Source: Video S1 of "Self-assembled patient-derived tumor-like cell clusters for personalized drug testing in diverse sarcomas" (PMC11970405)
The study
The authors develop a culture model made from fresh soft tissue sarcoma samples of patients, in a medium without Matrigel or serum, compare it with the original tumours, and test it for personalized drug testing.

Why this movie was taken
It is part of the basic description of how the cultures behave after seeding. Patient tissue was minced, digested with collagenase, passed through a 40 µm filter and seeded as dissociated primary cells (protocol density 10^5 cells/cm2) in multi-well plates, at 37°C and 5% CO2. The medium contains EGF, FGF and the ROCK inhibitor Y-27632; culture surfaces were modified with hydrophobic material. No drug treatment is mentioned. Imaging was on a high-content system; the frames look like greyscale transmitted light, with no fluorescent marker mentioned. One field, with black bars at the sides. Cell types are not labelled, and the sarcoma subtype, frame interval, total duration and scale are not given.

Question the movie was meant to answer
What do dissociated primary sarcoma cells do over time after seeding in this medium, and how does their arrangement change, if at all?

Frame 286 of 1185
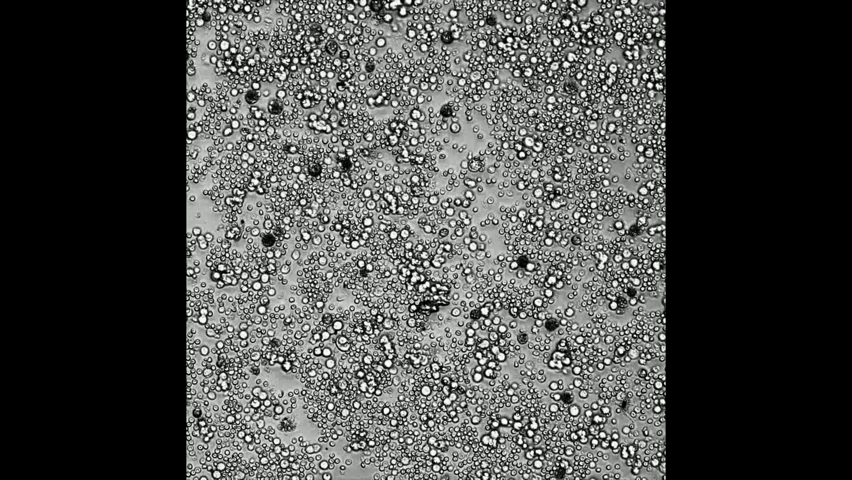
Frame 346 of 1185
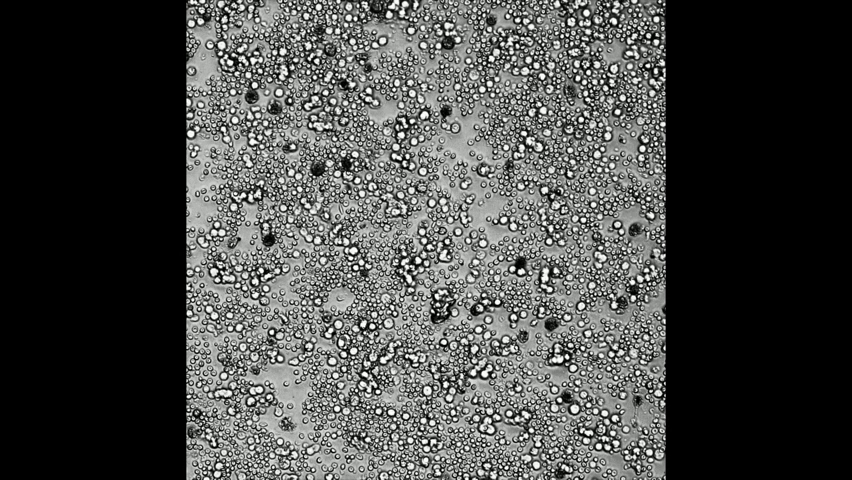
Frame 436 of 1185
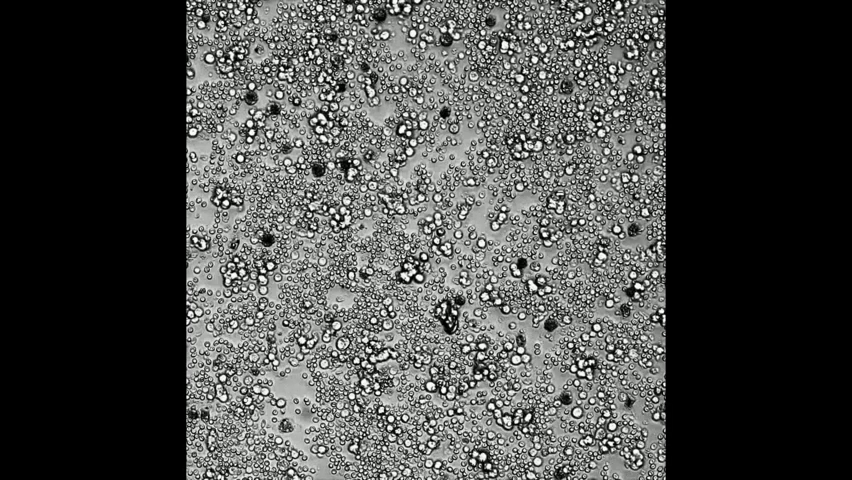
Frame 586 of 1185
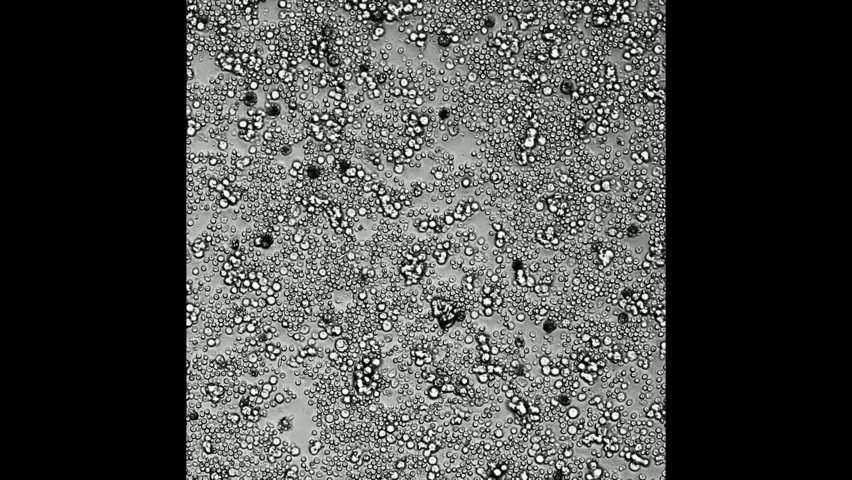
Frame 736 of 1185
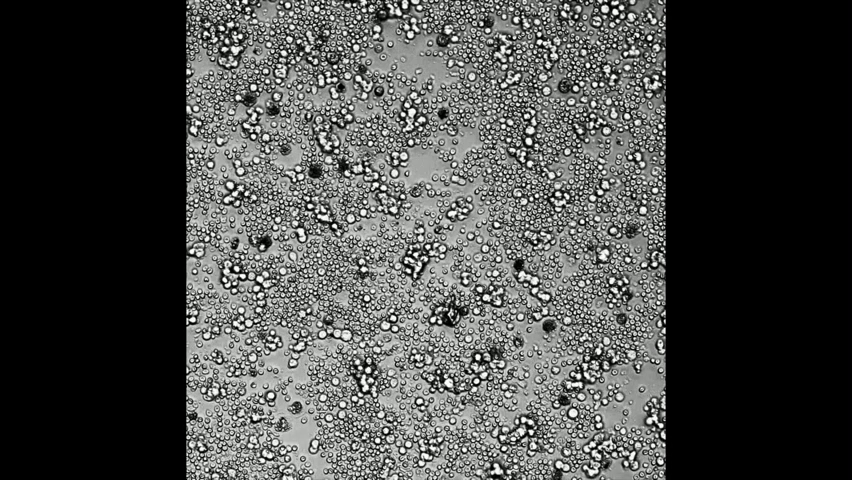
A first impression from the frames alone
One dark granular body becomes two: a candidate division, or two overlapping cells parting. Seen: one dark round body at frames 271-346 looks larger and irregular, then drawn out diagonally, at about 372-406. From about 436 two dark bodies are present, one near the original place and one below it. The lower one moves farther away and becomes a small, smooth, dark-rimmed sphere that then barely moves from about 710 to the end. The notes say no division was identified and do not mention this pair. Inference: enlargement, elongation and separation into two similar bodies is what division of a pigment- or granule-laden cell would look like. Two stacked cells sliding apart, or a second dark cell arriving, would look similar at this sampling. Shrinkage to a smooth sphere could instead mean that one of the two later died.

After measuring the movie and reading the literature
A passing cell only looks like a division
The dark cell that seemed to split in two very probably did not divide: a second granular cell, already visible as a separate cell before the supposed elongation, came in from the upper left, moved round it and left on the other side.

The decisive test for division, a nuclear or DNA label, cannot be run on this movie, and no division was identified in it that could serve as a positive control. What can be tested is whether two cells were there beforehand. They were.

The first reader saw one dark granular body become two. Each image is held for about 15 frames, so the event covers about a dozen real images, and I viewed each one. The later part of the description is right: a diagonal dark shape at frames 383-413, two bodies from 427, and the lower one ending as a smooth, nearly still sphere.

The starting point is wrong. Before contact, a blob detector finds a second dark object beside the resident cell at 5 of 5 time points from 277 to 337. By eye it is a clear, separate granular cell at 293 and 337 and less distinct at 307 and 323. From 337 to 427 it can be followed in 7 of 7 images as an elongated, speckled cell with its own outline. It passes over the top of the resident, bends down its right side and leaves below right. Separation falls from 28 px to 10 px, then rises to 17 px by 443. The 'elongated body' is this visitor pressed against the resident.

Area agrees. The resident measures 94-112 px before contact and 82-100 px after separation, and the two together are then about 200 px, twice the earlier value. A divided cell would share its area instead. This holds at six settings. Drift is below 1 px.

Some measurements are weak or point the other way. The resident looks irregular at 293-307 and dips to about 80 px at 337. The visitor's dark area alone is no greater than many random places in this crowded field. Automatic tracking lost the visitor in both directions, so its path through contact is judged by eye, and its link to the cell at 277-293 is probable. The verdict needs only the two outlines at 337-353, which meets the first reader's own refuting condition.

I put division at about 2%. What is seen is one cell passing another, in one event. Active crawling, cell type and any later death are untested. The paper shows the movie only as cluster assembly, and its stills in Figure S1B are too small to show the pair. Single tumour cells moving to others are already described (PMC5338862), and overlap is a recognised difficulty in label-free movies (PMC10551030). The finding is ordinary.

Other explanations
1. Division of A (about 2%). For: two dark granular bodies afterwards; A looked larger and irregular at 293-307 and is slightly smaller at 337. Against: B is already a separate outline at 293 and 337; A does not halve, and A plus B is about twice A's earlier area. A nuclear label would be needed to exclude it outright.

2. Two stacked cells parting with no prior approach (about 2%). For: contact or partial overlap at 353-413. Against: centres more than 12 px apart at 277-337 and background-level pixels between them at 277-323.

3. Artefact of drift, focus or splicing (about 1%). Against: small global shift and recognisable neighbours. Each image is held for about 15 frames, which makes changes look abrupt.

4. Later death of B (cannot tell). A smooth nearly still sphere would also result from simple rounding; no viability dye.

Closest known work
Nearest opened: PMC5338862 (passages). Single melanoma cells move up to three cell diameters to an aggregate in Matrigel, imaged every 10 min. Same: single tumour-derived cells translocate and make contact. Differs: those cells join the aggregate; here one cell passes another and leaves. What is left as new is one unlabelled encounter, which is not a finding.

PMC10551030 (opened, passages): label-free dataset noting that cells can partially overlap while mitosis yields new cells, and that mitotic cells are recognised by rounding and chromosome condensation. Same: the ambiguity. Differs: annotated cell lines in DIC.

PMC11970405 (source, opened): same movie, reports cluster assembly only.

PMC4845473 (not opened; abstract): tracking overlapping nuclei for mitosis analysis.

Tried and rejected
Division: a separate outline before contact and no halving of A or conservation of total dark area. Single-threshold areas: repeated at six settings because contact distorts the split between A and B at 353-413 and 487. Dark area as proof of B: rejected, since random discs often hold as much. Automatic linking of B: failed in both directions. The large dark-rimmed cell at about (333,50) as the source of B: rejected, it stays at left while B moves. A check returned no output and was rerun as a check. Frame interval from Figure S1B (roughly 8-10 min per image) is inference only and unused.

